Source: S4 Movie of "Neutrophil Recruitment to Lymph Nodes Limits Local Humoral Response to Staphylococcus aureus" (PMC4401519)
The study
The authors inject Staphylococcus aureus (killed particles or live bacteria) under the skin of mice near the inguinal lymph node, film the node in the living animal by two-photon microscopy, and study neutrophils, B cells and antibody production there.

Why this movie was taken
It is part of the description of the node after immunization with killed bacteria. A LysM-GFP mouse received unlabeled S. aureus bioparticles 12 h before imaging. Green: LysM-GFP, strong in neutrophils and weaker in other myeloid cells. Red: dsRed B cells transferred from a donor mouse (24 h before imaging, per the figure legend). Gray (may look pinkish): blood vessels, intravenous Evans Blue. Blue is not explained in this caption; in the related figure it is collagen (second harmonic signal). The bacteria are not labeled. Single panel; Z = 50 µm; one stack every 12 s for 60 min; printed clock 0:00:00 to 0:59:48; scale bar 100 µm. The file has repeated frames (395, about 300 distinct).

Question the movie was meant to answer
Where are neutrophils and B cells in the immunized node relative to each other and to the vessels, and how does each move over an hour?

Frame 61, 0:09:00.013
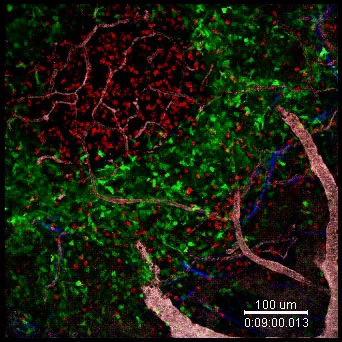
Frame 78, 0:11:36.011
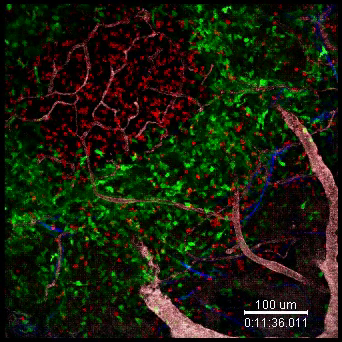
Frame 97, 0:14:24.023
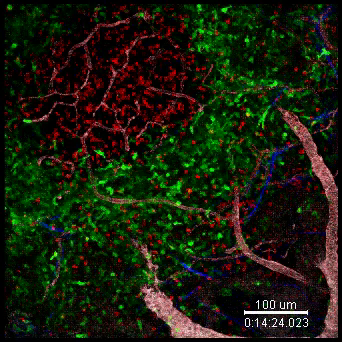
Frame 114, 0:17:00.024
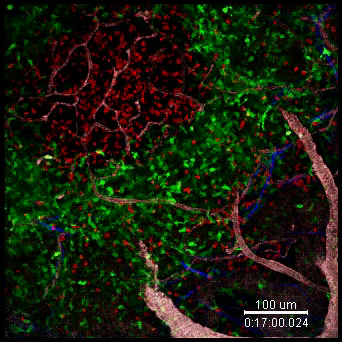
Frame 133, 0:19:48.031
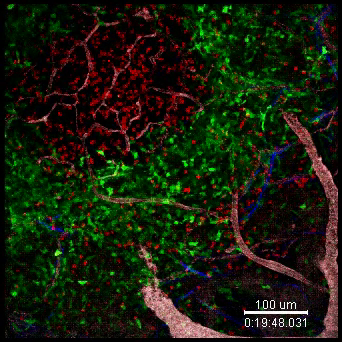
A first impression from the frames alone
Tissue myeloid cells mount a small vessel and shuttle along it, probably outside the wall. Frames: GFP cells move both ways along the linking vessel at roughly 8-11 µm per minute from 0:08:24 to the end. Two clearly come from the myeloid zone below it (about 0:21:15 and 0:35:36-0:37:36), and one straddles the lumen. Known: patrolling monocytes crawl at similar speeds inside vessels, with turns. Inference: arrival from tissue argues for an abluminal or perivascular-channel patrol, a different behaviour from the brief sightings on the large vessels.

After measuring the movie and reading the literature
Immune cells shuttle along one small vessel's outside
In a mouse lymph node 12 hours after injection of killed bacteria, at least three green immune cells moved from beside one hair-thin blood vessel onto it, and green cells then went back and forth along about 70 micrometres of it for most of an hour, probably on its outer surface.

The deciding test, position in single optical sections, cannot be run: the file is a 50 µm projection and nothing labels the wall. Everything below is from one vessel in one mouse, with at least three cells.

Twelve hours after injection of killed S. aureus, a thin vessel beside the follicle becomes a track for green cells. I removed repeated frames, found no drift, straightened the vessel and plotted green against time. Streaks run both ways, reverse and cross within about 70 µm. Cells enter at 8.4, about 21 and about 37 minutes; after 41 minutes they cannot be told apart. Straight runs go at about 7-12 µm/min. 

The motion is vessel-specific: 16.6 cell-minutes faster than 5 µm/min, against at most 0.8 on eight parallel lines, none on the left part of the same vessel and a mean of 0.37 on 80 random lines. The tracker breaks at crossings, so only one automatic track exceeds 30 µm, and a stricter tracker did worse; the long excursions are read from the kymograph.

In projection, all three visible arrivals come from beside the vessel, two from below and one from above. While moving, 72 of 110 points have the cell centre outside the dye's half-width. A comparison cell in S6, a smooth rod that follows a thin vessel with turns and looks luminal, has 8% at the same pixel size. I therefore think most of the motion is outside the lumen (about 75%). Against this, the first cell's first run is centred, the S6 rod is not a proven luminal cell, and a structure at another depth would also look off axis. Dye does not dip under the S4 cells, but neither does it under the S6 rod, so that test says nothing. Off-axis shuttling was not clearly repeated in the five other movies opened, three of which I saw only as stills. Neutrophil identity, a sheath, a cause and a function are untested.

The source paper has much of the setting: perivascular neutrophil-B cell contacts, B cells that oscillate along the outer wall, neutrophils beside vessels, and tracks in perivascular niches at day 7. I did not find this shuttling in what I read. The nearest paper I opened, PMC9672103, shows abluminal neutrophil crawling as a step on the way out of blood; PMC9715433 shows lymphocytes crawling in the HEV perivascular channel. What may be new is the direction and persistence: cells come from the tissue side and keep turning on a capillary. Optical sections with a wall label and intravenous anti-CD45 would settle it.

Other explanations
1. Crawling inside the lumen with turns (about 0.12). For: similar speed; the S6 rod looks luminal; the first cell is centred at first. Against: off-axis bodies, tissue-side arrivals. The dye-displacement test does not decide: dye over bright S4 cells does not fall (1.11 red, 1.24 blue), but the presumed luminal S6 rod gives no dip either (1.09, 1.03).
2. Cells at another depth on a fibre, reticular strand or lymphatic that projects over the vessel (about 0.1). For: 50 µm projection; off-axis position fits this too. Against: motion follows the vessel's curve and no parallel line shows it.
3. Artefact of drift, repeated frames or bleed-through (under 0.03). Against: checks.
Within the main reading: cells that have just left blood and crawl in the sheath before exit (about 0.2). Against: the three visible arrivals come from beside the vessel, though where those cells were earlier is unknown.

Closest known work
PMC9672103 (opened, passages), nearest: neutrophils crawl abluminally along pericyte processes of inflamed cremaster venules (about 20 min in earlier work it cites), then leave through exit sites. Same: abluminal neutrophil crawling. Differs: venules, cells from blood, one passage to an exit. Left as new here: arrival from the tissue side, and repeated to-and-fro on a lymph node capillary.
PMC9715433 (opened, passages): T and B cells crawl in the perivascular channel of lymph node HEVs at about 5.3 and 4.1 µm/min, then leave. Differs: lymphocytes, HEVs, slower, from blood.
PMC4401519 (source, opened): B cells oscillate along the outer vessel wall; neutrophils move in perivascular niches.
PMC6754587 (abstract only): neutrophils patrol uninfected lymph nodes; the opening seen mentions no vessel tracks.
PMC5347029 (abstract only): tissue neutrophils enter and crawl along lymphatic vessels; differs in vessel type and in being inside.

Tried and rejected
Dye displacement as a luminal test: no dip in the presumed luminal S6 cell, so uninformative. First lateral measurement: contaminated by neighbours, redone in a check. First tracker: broke visible streaks, retuned in a check. Cell width: does not separate vessel cells from tissue cells (both about 4-5 px). Drift and duplicated frames: excluded. Six searches returned no paper on tissue neutrophils shuttling on a lymph node capillary; this is weak evidence of absence.

